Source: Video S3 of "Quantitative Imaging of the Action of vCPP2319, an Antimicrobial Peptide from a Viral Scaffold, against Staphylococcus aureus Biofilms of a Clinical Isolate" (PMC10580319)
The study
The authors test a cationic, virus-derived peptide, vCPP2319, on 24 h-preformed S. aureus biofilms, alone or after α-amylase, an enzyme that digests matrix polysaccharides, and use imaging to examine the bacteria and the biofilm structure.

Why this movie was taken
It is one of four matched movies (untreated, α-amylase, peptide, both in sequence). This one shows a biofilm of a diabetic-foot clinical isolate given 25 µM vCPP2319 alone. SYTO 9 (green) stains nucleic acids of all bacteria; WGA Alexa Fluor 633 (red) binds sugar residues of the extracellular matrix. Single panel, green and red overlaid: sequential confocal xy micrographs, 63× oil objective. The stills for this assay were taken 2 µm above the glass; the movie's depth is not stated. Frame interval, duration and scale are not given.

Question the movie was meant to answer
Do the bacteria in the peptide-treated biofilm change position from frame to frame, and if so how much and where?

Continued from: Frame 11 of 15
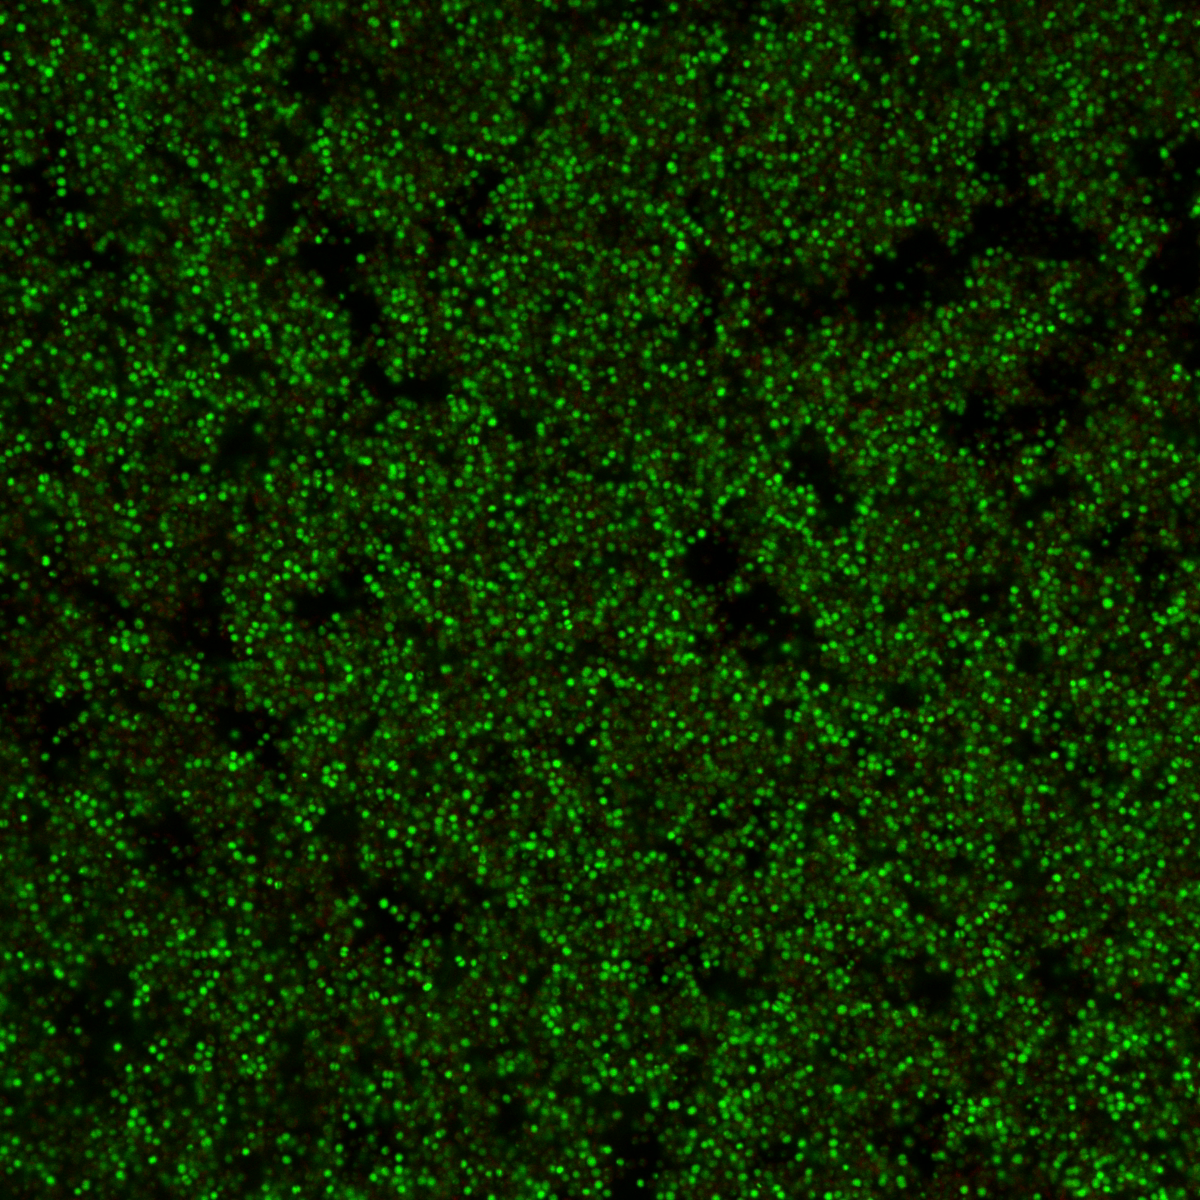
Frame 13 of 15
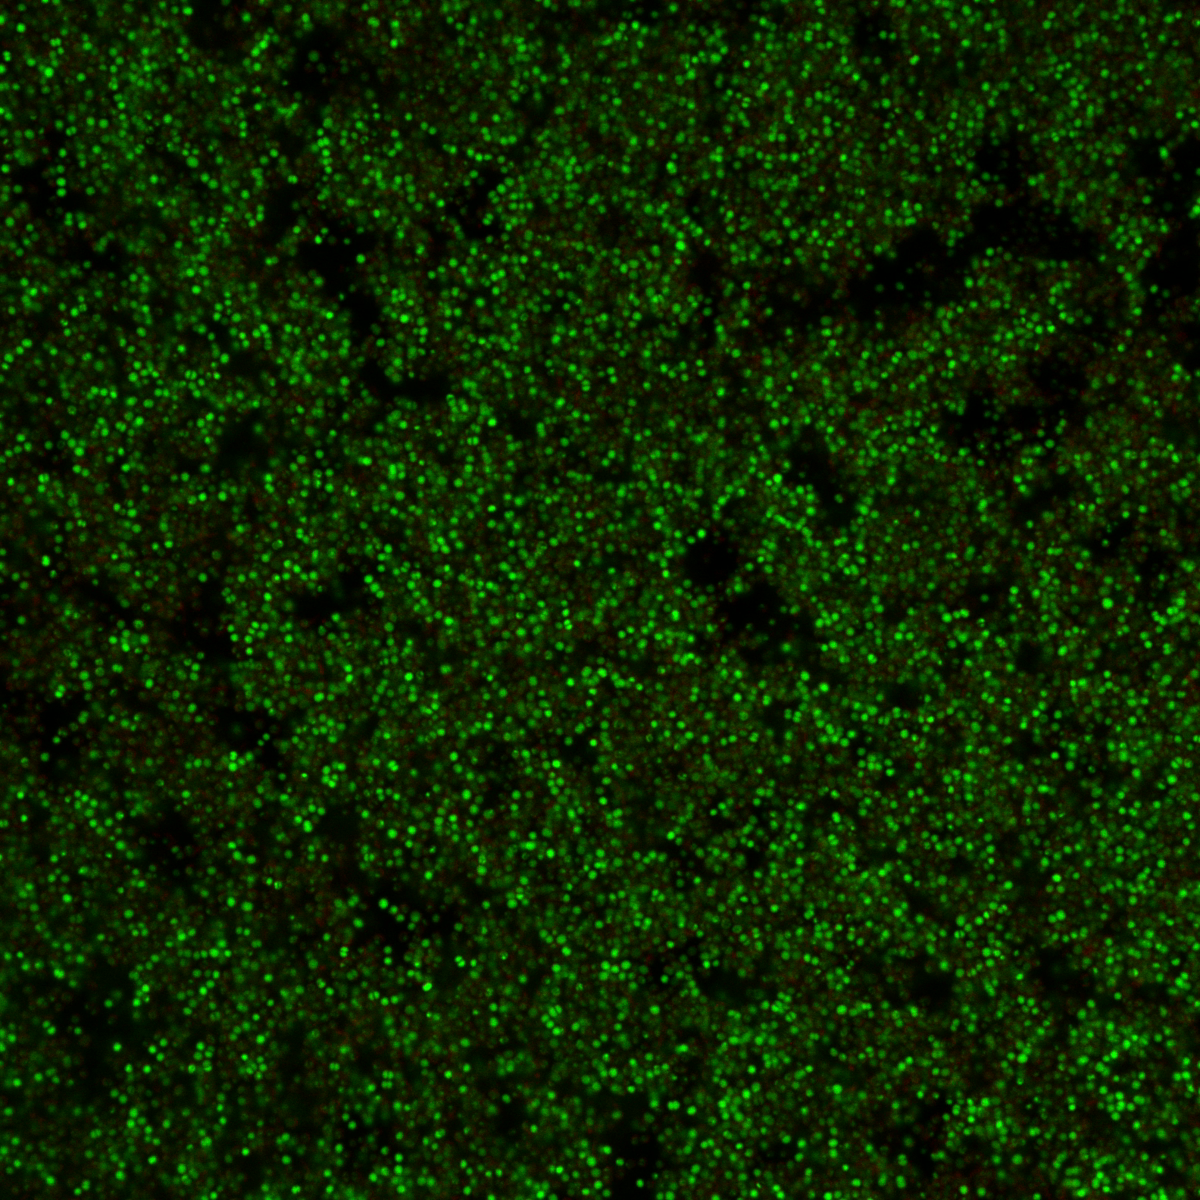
The treated biofilm again shows no collective rearrangement through frame 13. The mobile coccus has moved back next to its neighbour in the loosely packed clearing and now shifts only a little, while the lone coccus in the round gap is blurred again, as if it has swung out of the focal plane. The pair that tilted earlier now lies nearly in line with the bright coccus beside it, perhaps having stuck there. Other cocci in the crowded interior and at gap edges hold their neighbours and spacing, so no local patch is weakening as a whole.

In growing S. aureus, daughter cells are known to pop apart within milliseconds and stay joined by a hinge (PMC4999543), so even widely spaced frames should catch the result as an abrupt, lasting change in shape. I see none, which fits arrested growth, whether from vCPP2319 or the slow growth typical of mature biofilms. It also fits a recording much shorter than a division cycle. About 58 of 2,600 bright cocci have lost more than half their relative SYTO 9 signal, a steady accumulation of single-cell losses that shared bleaching does not explain.

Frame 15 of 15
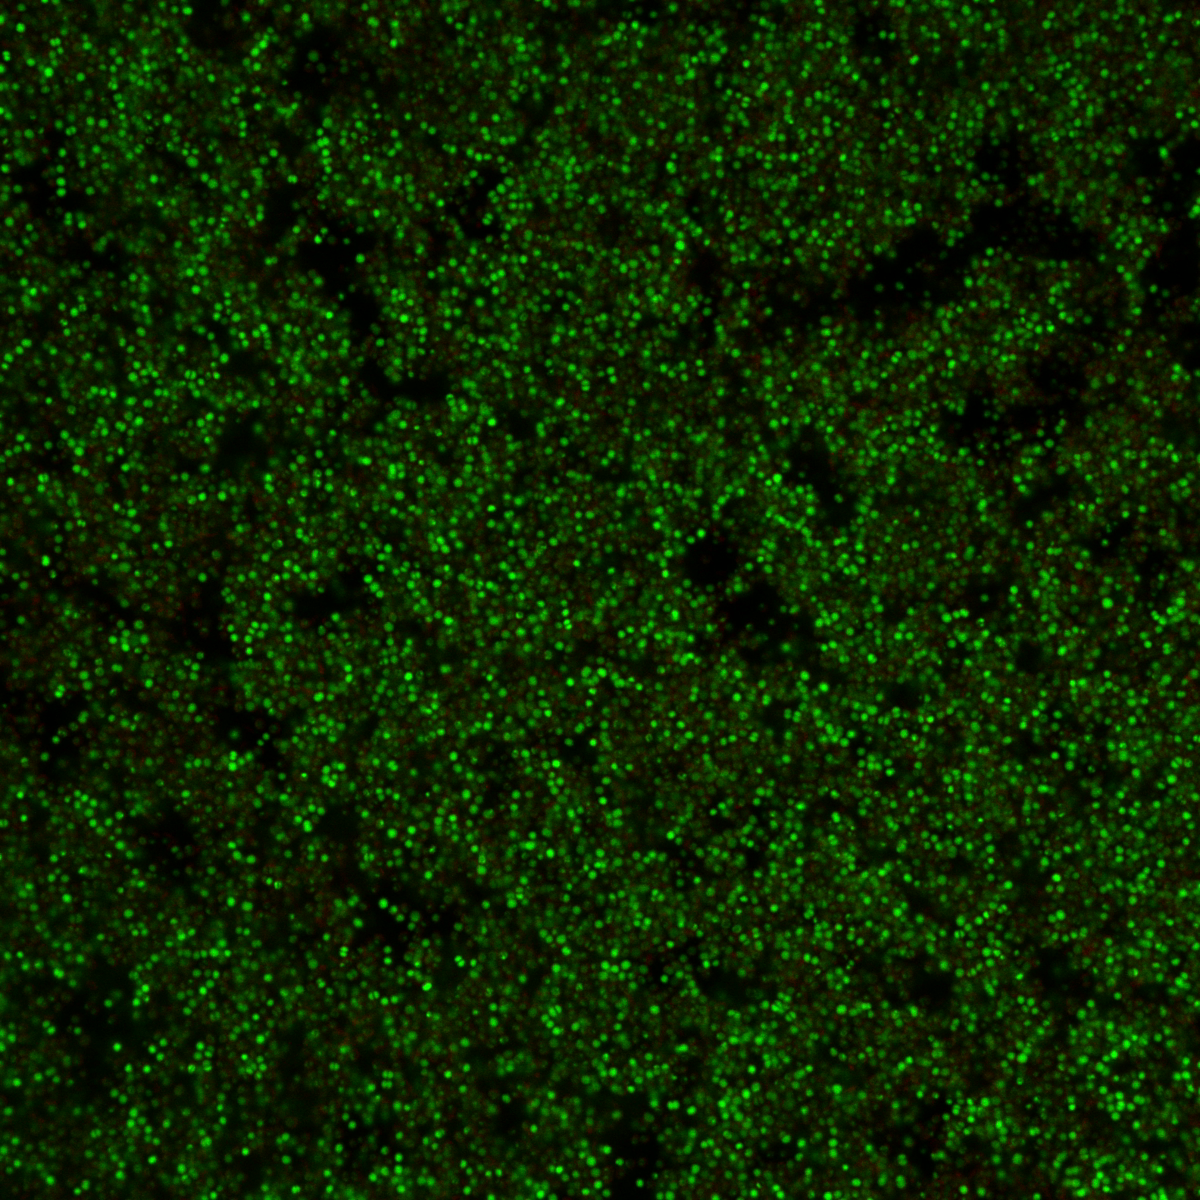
The treated biofilm ends the recording with almost all its cocci where they began. Half have moved less than about 3% of a cell diameter and nearly all less than a fifth. The exceptions are well under 1% of cells. The mobile coccus now stays near its neighbour, having explored a space about one cell diameter wide, and the lone coccus in the round gap is blurred at frame 14 and sharp again at frame 15, in nearly its original place. Both probably remain attached by something slack. Dim cocci in the largest elongated gap stay still, so an open neighbourhood does not by itself free a cell.

So vCPP2319 alone does not visibly set cells free here; it leaves a cohesive layer with rare, confined movers. What changes more is SYTO 9: about 80 of 2,600 bright cocci, 3%, have lost more than half their signal relative to the layer, almost none have gained, and the faded cells keep their outline. If the peptide acts mainly on membranes, as many cationic peptides do, single cells could be losing nucleic acid while wall and matrix bonds hold. Bleaching or a shift in depth could also contribute, and SYTO 9 alone cannot settle which.

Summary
This S. aureus biofilm is a crowded community of non-motile cocci, so its cells can shift only if thermal motion, flow, growth or detachment moves them. Their positions therefore report how firmly the matrix and cell-cell contacts hold them. At frame 1, after 25 µM vCPP2319, SYTO 9 marks a dense layer of single, paired and clustered cocci, broken by irregular cell-poor gaps, with dim WGA signal outlining many cells. Through frame 15 the layer keeps this arrangement: the gaps neither widen nor fill, and I see no division or detachment. A very few loosely held cocci do move. One hops back and forth within about one cell diameter, a pair tilts in the early frames, and a lone coccus in a gap repeatedly blurs and sharpens, as if bobbing in depth. Meanwhile single cocci gradually lose SYTO 9 in place while their neighbours stay bright: about 3% of bright cells lose more than half their signal, against about 11% dimming in the typical cell, which is probably bleaching. Stillness does not show survival: killed cocci with intact walls could remain anchored. Frame interval is unknown, so timing is limited to frame number.

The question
Mostly no: nearly all cocci stay within a fifth of a cell diameter of their frame 1 position, both in the dense interior and around the gaps, with no collective drift. The exceptions are well under 1% of cells. The clearest, a coccus in a loosely packed clearing, jumps up to nearly one diameter between frames, for example at frames 6 and 9, yet returns close to its start at frames 8 and 11, so it is confined rather than free. The untreated movie is similar, with most cells still and a few jiggling in place, so this movie gives no sign that the peptide alone loosens the layer. In the α-amylase movie cells cannot be matched from frame to frame. The answer is clear for sideways movement in this plane; slow creep and vertical loss remain uncertain without frame interval or depth.

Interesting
1. Single cocci fade one by one, gradually and in place. About 3% lose more than half their relative SYTO 9 signal here, against about 1% in the untreated movie. Peptide-damaged cells leaking nucleic acid or dye would fit, but light damage, movement in depth or different imaging settings could explain it. The fading is clear; its cause is not. A propidium iodide and labelled-peptide time series at varied laser power would separate these.

2. The gaps persist unchanged, and some contain isolated cocci, most still and a few wobbling, with almost no WGA signal around them. The gaps could be water channels formed during growth or scars of earlier cell loss. What tethers these cells is unseen; extracellular DNA or protein is a guess. DNase or protease treatment while tracking them would test it.

3. WGA signal outlines many cocci as rings. WGA is known to bind staphylococcal wall sugars (PMC7427965), so much of it may mark walls rather than matrix, and it is far weaker than in the untreated movie. That difference might reflect peptide action or display settings. Separate channels, a PNAG-deficient mutant and dispersin B treatment would test it.

